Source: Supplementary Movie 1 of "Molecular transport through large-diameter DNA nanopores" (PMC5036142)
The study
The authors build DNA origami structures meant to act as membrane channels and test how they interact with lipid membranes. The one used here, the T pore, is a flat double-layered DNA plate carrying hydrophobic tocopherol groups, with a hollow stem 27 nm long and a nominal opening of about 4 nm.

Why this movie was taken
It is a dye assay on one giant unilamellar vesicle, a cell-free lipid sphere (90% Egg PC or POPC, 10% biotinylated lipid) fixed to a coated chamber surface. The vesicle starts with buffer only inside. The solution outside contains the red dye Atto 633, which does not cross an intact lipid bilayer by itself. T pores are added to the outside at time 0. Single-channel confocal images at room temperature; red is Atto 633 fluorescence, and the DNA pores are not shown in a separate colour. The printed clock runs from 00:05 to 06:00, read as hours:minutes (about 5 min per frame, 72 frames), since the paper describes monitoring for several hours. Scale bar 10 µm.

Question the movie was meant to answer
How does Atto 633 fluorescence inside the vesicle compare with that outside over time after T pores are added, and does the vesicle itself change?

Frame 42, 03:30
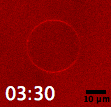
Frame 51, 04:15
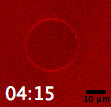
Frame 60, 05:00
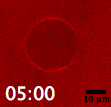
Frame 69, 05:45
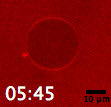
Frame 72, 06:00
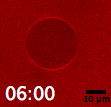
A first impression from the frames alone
The filled vesicle behaves as if resealed: permeability seems to drop at least about a hundredfold within minutes of opening. Seen: after 02:50 the lumen darkens steadily from about 99% to about 84% of a steady bath, with no plateau. Inference: if imaging bleaches trapped dye at roughly 5% per hour, a continuing deficit near 16% limits dye exchange to roughly 0.3 per hour or less, whereas filling needed roughly 25–30 per hour. The paths would then have been transient, which is unexpected for stably inserted T pores and fits a self-healing lipid defect, pores leaving or tipping out once stress is relieved, or blocked stems. An optical change remains possible.

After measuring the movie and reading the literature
DNA-pored vesicle fills, then seems to reseal
One giant lipid vesicle exposed to DNA pores filled with dye within minutes, but its interior then dimmed steadily for three hours while the outside stayed constant, as if its openings had nearly closed and imaging was slowly bleaching the trapped dye; this was not tested directly.

The claim concerns one vesicle, and the experiments that would prove it, bleaching the lumen or adding a second small dye after filling, were not done.

What is seen is firm. The lumen stays at 6-11% of bath for 2 h 40 min, reaches 93% in one frame and 100% in the next, then loses 4.8% of bath per hour without levelling off, ending at 85%. The bath and membrane signals hardly change, the loss is uniform, and swelling could account for at most a quarter of it.

What it means is inference. A lumen still exchanging at the filling rate, about 31 per hour, could not drift away from its bath. With constant bleaching, the curve limits later exchange to 0-0.065 per hour. By the authors' formula one T pore gives about 0.2 per hour here, so filling took some 150 pore-equivalents and less than one remained. Bleaching itself was not measured.

Movie 5 gives a mixed comparison. With the same laser, one vesicle remains at bath level for about 4.5 hours, so scanning does not darken every filled lumen. Its neighbour overshoots bath, declines irregularly and settles at 0.93. That suggests reduced, not abolished, exchange. Thus of three vesicles followed for hours after filling in the movies, one appears nearly closed, one is intermediate and one remains open.

Movie 2 shows the bulky dextran channel for the main vesicle. Lumen counts rise from 1.85 to 5.33 of about 60 at the opening frame with gain unchanged. The display is then rescaled; reconstruction suggests 8-9 counts and no further rise. Crosstalk alone fits worse in 32 of 32 frames, but that test assumes Poisson counts, and crosstalk would need only a 5% lower bath. A brief opening wider than the pore is possible, not shown.

The paper's own plots count against a general claim. Fig. 3e, attributed to this vesicle, is flat after filling and disagrees with the movie; all three external-tocopherol traces in Supplementary Fig. 20 look flat. Fig. 4f and one biotin trace do decline. The text and the reviewer file do not discuss it.

Burst-then-stop leakage is known for antimicrobial peptides (PMC12415194), and dimming of sealed vesicles by bleaching is recognised (PMC9474448). What may be new is near-closure after filling by DNA pores. I put near-closure with bleaching at about 65% for this vesicle, and the broader transient-defect reading at 35%. What closed is unknown.

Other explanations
(1) Exchange continues; dimming is optical (focus, refractive change as sucrose and glucose exchange): 15%. For: small drift; Movie 2's apparent radius steps from 26.7 to 26.0 px at opening. Against: uniform loss at constant rate, steady bath and ring, stable radius afterwards.
(2) Permeability falls gradually over hours with stronger bleaching: 10%. For: gives a moving quasi-steady state; Movie 5's right vesicle suggests partial permeability. Against: needs a finely tuned decline to give a constant slope; strong bleaching conflicts with Movie 5's flat vesicle if settings match (unknown).
(3) Sealed, but loss mainly by dilution: 5%. Against: at most 1.1 of 4.8% per h.
(4) Lumen dye lost by binding to membrane or DNA: 5%. For: bright rings and overshoot in Movie 5. Against: Movie 1's ring excess does not grow.
(5) Display artefact in Movie 1: under 5%; bath constant and unsaturated. Movie 2 is rescaled frame by frame after 02:45.

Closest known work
PMC5036142 (source, opened): same vesicle; reports filling only; Fig. 4f shows an unremarked decline.
PMC12415194 (opened, keyword passages): nearest in kind. Antimicrobial peptides give a burst of leakage that declines or stops, often before emptying. Same burst-then-stop behaviour; differs in agent, vesicle and readout.
PMC9474448 (opened, keyword passages): peptide pores in GUVs by inside/outside ratio; controls without added peptide stay constant or decrease owing to bleaching. Same reading of dimming in a sealed lumen; no open-then-sealed vesicle in the passages read.
PMC6906287 (opened, keyword passages): another DNA nanopore in GUVs over 8 h; rapid single-frame filling, size selection; no resealing in the passages read.
PMC8323123, PMC4197780 (abstract openings only): transient pores in GUVs by light or osmotic swelling.
What is left as new: one vesicle suggesting that filling induced by a DNA pore can be followed by near-closure.

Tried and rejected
Bath drift, saturation, ring spill, radial shading and dilution were measured and do not explain the fall. An earlier claim that Movie 5's right vesicle is nearly sealed at the same rate as Movie 1 was dropped: it levels off at 0.93 and shows brief upticks near frames 41 and 67. Movie 4's trapped dextran loses display saturation over 10 h (1.00 to 0.77), compatible with bleaching but too clipped for a rate. Before opening the lumen already crept up from 0.064 to 0.106, so slow leak or haze exists without filling; unfilled Movie 5 vesicles and the Fig. 4f control creep too. Movie 2 reconstruction after frame 33 scatters (lumen-only estimates about 6-15; frame 43 is anomalous) and assumes a constant bath; frames 1-6 are clipped. Movie 4 background did not settle crosstalk. Movie 2 measures made with the Movie 1 mask were misregistered and discarded. Searches found no resealing after DNA-pore influx, by title and abstract only.

